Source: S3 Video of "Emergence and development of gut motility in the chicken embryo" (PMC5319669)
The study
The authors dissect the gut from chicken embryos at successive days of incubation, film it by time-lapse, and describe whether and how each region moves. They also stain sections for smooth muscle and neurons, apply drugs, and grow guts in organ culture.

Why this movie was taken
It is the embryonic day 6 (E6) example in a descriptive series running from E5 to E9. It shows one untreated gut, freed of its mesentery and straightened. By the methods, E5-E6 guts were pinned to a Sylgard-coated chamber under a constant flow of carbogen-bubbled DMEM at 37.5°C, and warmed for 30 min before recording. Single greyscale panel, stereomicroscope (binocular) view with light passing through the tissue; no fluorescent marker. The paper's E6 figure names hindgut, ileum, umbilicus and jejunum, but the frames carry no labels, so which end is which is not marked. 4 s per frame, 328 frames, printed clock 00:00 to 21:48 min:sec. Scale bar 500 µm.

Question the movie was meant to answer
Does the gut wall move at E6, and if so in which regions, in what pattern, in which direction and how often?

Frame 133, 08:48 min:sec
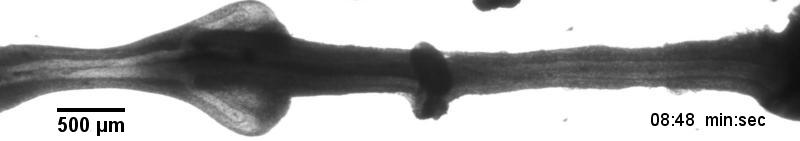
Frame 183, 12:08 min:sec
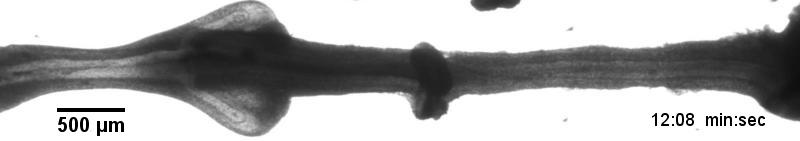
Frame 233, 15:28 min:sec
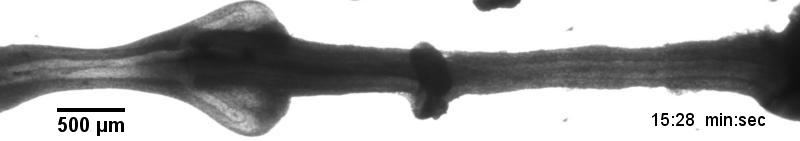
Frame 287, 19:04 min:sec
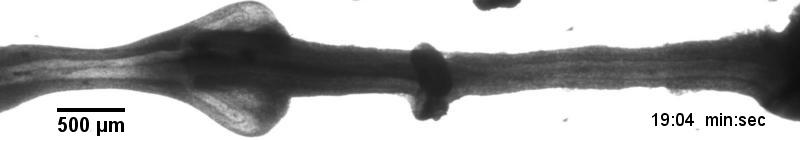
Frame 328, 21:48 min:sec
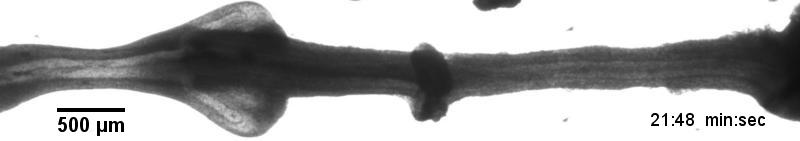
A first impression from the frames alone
An ileal pulse starts from the umbilical side after the missed beat. The pulse near 21:02 appears at the collar and near jejunum first and reaches the ileum beside the buds a few seconds later, reversing the usual order. It comes only about 26 s after the 20:36 tug instead of 42-60 s, and the jejunum converges 30 s later instead of about 60 s. Both shortened delays fit an origin nearer the jejunum. This suggests that tissue near the umbilicus can initiate activity when the usual drive has been absent for about 144 s, like an escape beat. Mechanical triggering by the 20:36 pull on the collar is an alternative.

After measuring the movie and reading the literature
Embryo gut beat restarts from the navel side
In one 6-day chick embryo gut, 1 of 13 recorded contractions of the ileum ran backwards, starting near the umbilicus after a skipped beat, at the moment a hindgut contraction pulled on that region; what set it off is untested.

What cannot be tested here comes first. The movie holds one such event, from one gut, and offers no imposed pull, calcium or voltage record. The trigger is therefore inferred, while the order of movement is measured.

In this E6 gut a hindgut contraction is normally followed 18-36 s later by the ileum, then the umbilical collar, then a wave along the jejunum. Twelve of 13 ileal pulses follow that order. The thirteenth reverses it. After a hindgut beat at index 289 with no ileal answer, and 129 s of rest at the collar, the collar darkens about 12 s before the ileum. Sideways displacement shows the same change of sign. The collar-to-jejunum delay stays ordinary, 13 frames against 12-16, while the ileum-to-jejunum delay shrinks. An origin near the collar explains these together. It is not a passive effect of being pulled: in the other 13 hindgut tugs the collar does not darken, and here it does. Some evidence is weaker: with the tug step removed, the displacement lead is only 1-1.5 frames, and the first pulse had a short jejunal delay without reversal.

Why it fired is open. The collar darkens during the hindgut tug, which favours a pull on fully rested tissue (48%). Yet the pull on the ileum was no stronger than usual, and the larger collar step may be the contraction itself. A spontaneous escape beat is almost as likely (36%). It fits the beating that starts beside the umbilicus at E5, every 71 s in S2. But a 71 s clock should have fired earlier, and a probably similar rest at the start of the movie ended in an ordinary beat. The first reader's escape-beat reading is thus partly supported.

In the companion movies, umbilicus-first ileal waves are at most 1 of 20 at E7 and about 13 of 30 at E8, where several slopes are shallow. E5 direction could not be resolved, and E9 was not measured.

The source paper names hindgut and duodenum as the E6-E8 sources and gives no E6 ileal speed. Fig 2, from this gut, does not reveal the reversal. Published work on older chick gut already has origins at the umbilical border, masked rhythms and tap-induced contraction, and a model in which the longest-rested site fires next. What remains new is the earlier stage and the sequence missed beat, pull, reversed wave, seen once. The faster originals, and pulls given after different rests, would decide the trigger.

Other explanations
(1) Spontaneous escape beat of latent umbilical-side tissue: 36%. For: an E5 gut beats every 71 s, and the paper places E5 beating next to the umbilicus without hindgut motility; E8 umbilicus-first waves are common, 13 of 30. Against: coincidence with the tug; 129 s of silence is longer than the E5 period; the movie probably opens in a similar rest (jejunal peak 12, collar peak 30), which ended in an ordinary-direction beat (start of that rest inferred).
(2) An aboral jejunal wave crossing the umbilicus: 7%. Against: none visible in 299-309; right jejunum peaks afterwards, at 326. It was judged from the map, not by a detection test.
(3) False reversal caused by tug displacement: 3%. Against: motion-following darkening gives the same reversal, and 0 of 13 other tugs darken the collar.
(4) Unusual conduction of the 289 or 310 hindgut beat: 6%. Against: the ileum, which lies between, should move first, unless its shallow early contraction was missed.

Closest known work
Nearest, opened: PMC8874353. Same: wave origins in chick midgut are frequent at the jejunum-ileum border at the umbilicus, with mechanical forces suggested. Differs: E8-E12, no missed beat, no hindgut pull.
PMC11903454, opened in passages. Same: latent rhythms masked and reset by passing waves, released when freed; tapping elicits contraction. Differs: E12 caecum, by cutting or tapping.
PMC9465477, opened and read whole. Same: the longest-rested site most probably fires next. Differs: simulation, E8-E14.
PMC5319669, source, opened. Same: E5 umbilical-side beating. Differs: no E6 reversal described.
PMC10245550, not opened (abstract): hindgut-cloaca coupling, another organ.
PMC6158196 and PMC6826228 (early mechanosensitivity, peristaltic reflex) could not be opened and may contain the trigger result.
Left as new: only the stage (E6) and the natural sequence missed beat, pull, reversed wave, seen once.

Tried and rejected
Width kymograph: almost no ileal width change, so no order from it. 'Largest tug of 14' as evidence: withdrawn, because collar and jejunal steps include the new contraction and the ileal pull was not larger. Short jejunal delay as sole evidence: rejected, since pulse 29 shows it without reversal. My earlier statement that E7 has no umbilicus-first wave: corrected. A pairing count gave 12 forward-consistent, 7 reverse-consistent and 3 only reverse of 23, but windows overlap neighbouring waves; the slope scan gave 18 forward, 1 reverse, 1 flat of 20. E8 trough pairing gave 12 umbilicus-first, 9 caecum-first, 15 flat of 36; the slope scan 13, 13, 4 of 30. Several E8 slopes are shallow (2-4 frames), so 13 is an upper figure. E5 direction: not resolvable. S6 (E9) opened, not measured.

